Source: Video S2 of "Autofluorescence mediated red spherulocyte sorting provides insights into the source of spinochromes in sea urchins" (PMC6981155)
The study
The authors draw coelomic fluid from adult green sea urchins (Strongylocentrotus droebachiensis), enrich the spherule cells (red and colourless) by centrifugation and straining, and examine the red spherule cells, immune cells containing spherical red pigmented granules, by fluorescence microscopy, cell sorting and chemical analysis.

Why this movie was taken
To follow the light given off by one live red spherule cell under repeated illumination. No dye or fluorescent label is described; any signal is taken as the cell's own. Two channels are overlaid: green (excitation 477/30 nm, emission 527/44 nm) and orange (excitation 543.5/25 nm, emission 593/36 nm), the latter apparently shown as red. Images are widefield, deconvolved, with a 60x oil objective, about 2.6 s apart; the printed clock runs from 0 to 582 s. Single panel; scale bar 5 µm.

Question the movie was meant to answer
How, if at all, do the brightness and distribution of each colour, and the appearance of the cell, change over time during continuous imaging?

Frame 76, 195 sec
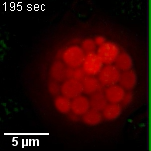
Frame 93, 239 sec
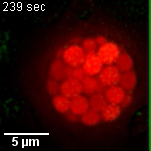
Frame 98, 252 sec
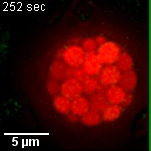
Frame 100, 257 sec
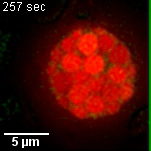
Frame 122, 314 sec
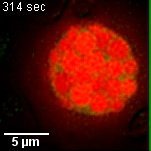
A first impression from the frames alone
Sudden lurch coincides with a roughly threefold jump in 527 nm emission. Seen: after minutes of near-stillness, the cell shifts by about 0.8 µm and its spherules rearrange within one frame step, and in the same step 527 nm emission roughly triples and appears at the rim and between spherules. Objects outside stay put. Inference: a threshold event, such as membrane or spherule damage with calcium entry and cortical contraction, could couple movement to chemistry. Rolling alone explains the movement but not the jump. The slight quickening of 527 nm emission one frame earlier suggests that the chemical change could precede the motion.

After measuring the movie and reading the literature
Urchin cell's green glow jumps during a lurch
After four minutes of bright light, one sea urchin red immune cell lurched and its green glow tripled between its pigment granules; a similar abrupt green step appeared in 3 of 8 other cells checked, but only 1 of those 3 clearly moved at the same time, so the lurch and the glow may simply both follow from light damage.

The tests that would settle cause (permeability dye, calcium or pH reporter, light-dose control) do not exist in these data, and the test of coupling that could be run came out mostly against it.

What is seen, in one cell at 2.6 s resolution, is real. The red spherule cell brightens smoothly in orange for four minutes with very little green. Between 252 and 257 s it shifts 0.55 and then 0.27 µm and its spherules rearrange, while green goes 5.1, 6.8, 20.1, 17.9. Neighbouring debris, background green and total orange barely change, so a stage or display jump is excluded. The added green lies in gaps and rim rather than in bright spherules (3.0 to 21.5 against 14.9 to 25.2). Because early gap signal is near zero in a deconvolved, contrast-adjusted overlay, "threefold" is a display ratio.

Does chemistry lead motion? Green rose 35% at frame 98 with orange displaced 0.15 px. That is one frame in one cell, and smaller motionless rises at frames 64 and 87 led to no lurch. I leave it as a hint.

Does motion go with green? In this movie, a larger lurch at 152 changes green by 8%, and green steps at 108 and 123 come almost without motion. In S1, 3 of 8 other bright cells have one dominant green step, 2 brighten over two frames and 3 have none. Of the 3 abrupt ones, cell 15 clearly changes shape at the step, cell 26 slightly and cell 0 not detectably (images). S1 is sampled at 26 s, compressed, saturated and from the same field, so it limits the claim without settling it.

The most economical reading is a photodamage threshold at which an internal barrier fails and green appears between spherules. The closest opened parallel is acridine orange: under blue light lysosomes leak, and the green rise is easier to see than the red fall. Here, though, no spherule visibly bursts, orange in the gaps hardly rises, and the green emitter is unknown. Calcium entry and contraction are untested; the outline grew 3.7%. A roll bringing a different section into view remains the main rival.

The paper reports green around the sacs and prints this cell at 192 and 322 s, either side of the step. Fig. S1 and Fig. 2 have no time course. What is left as new is small: the abrupt timing, and one coincident lurch.

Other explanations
1. Coincident roll or axial shift showing a different optical section, about 20%. For: spherules move as in a roll; orange sharpness falls at 99; most S1 steps have no matching motion, so motion may be incidental. Against: green already up 35% before motion; stays up after it; the 152 lurch gives only x1.08 and the frame-24 one nothing; cell 0 steps x1.84 with ordinary image similarity (cc 0.90, rank 9 of 11).
2. Deconvolution/contrast non-linearity as sole cause, about 10%; likely an amplifier. For: gap green near zero before, speckle. Against: background and orange steady, other cells step at other times. S1 comes from the same raw field, so it is not an independent check.
3. Calcium entry with cortical contraction (first reader), about 7%. Untested; area grew rather than shrank, mildly against.
4. Orange bleed-through, about 3%: orange flat, patterns decorrelate.
5. New green chemistry in the cytosol without a leak (e.g. flavin oxidation), about 5%: not excluded, not tested.

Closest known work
PMC10459729 (opened): nearest known result for the kind of event. Acridine orange photosensitises lysosomal membranes under blue light; Fig. 1B caption reports leakage and green emission at 40-120 s, and the text says the green rise is easier to detect than the red fall. Same: light, sensitising granule content, green rise outside granules. Different: added dye, fibroblasts, no lurch, mechanism established there but not here.
PMC6981155 (source, opened): same cell, endpoints and green location; not the step or its timing.
PMC9158258 (opened): A2E plus blue light raises lysosomal permeability in retinal pigment cells; hours, added dye.
PMC9471872 (opened): red spherule cell populations; nothing on light response in the passages returned. It cites Coates et al. 2018 on echinochrome release, not retrieved by my search.
PMC2939899, PMC5808065 (search results only): photosensitiser membrane damage; photo-induced oxidative stress on mitochondria.
Left as new: the step-like timing of dye-free green in one red spherule cell, with a lurch in the same frame step.

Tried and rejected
Stage jump, splice or gain change at 98-100: rejected. Field-wide green haze jumps do occur at frames 132-135 and 176, not at 99.
Motion coupled to green in general: not supported (S1).
Green/orange exposure-order offset at 98: not seen; motion briefer than an exposure cannot be excluded.
Frame 99 as a blend of 98 and 100: R2 0.65, so smeared or intermediate.
Outline smoothing at 99: roughness 0.98, 0.95, then 1.12 at frame 100; not claimed.
Green onset as a common single step: not supported; 3 of 8 other cells. The main cell itself, at 26 s, has equal steps at frames 11 and 14.
Automated S1 tracking unreliable: frame 2 has a white decode band; fixed windows used instead. S1 motion measures are limited by orange saturation and compression: the control (main, frame 11) is detected by cc 0.68, but its shift is underestimated (1.8 px).

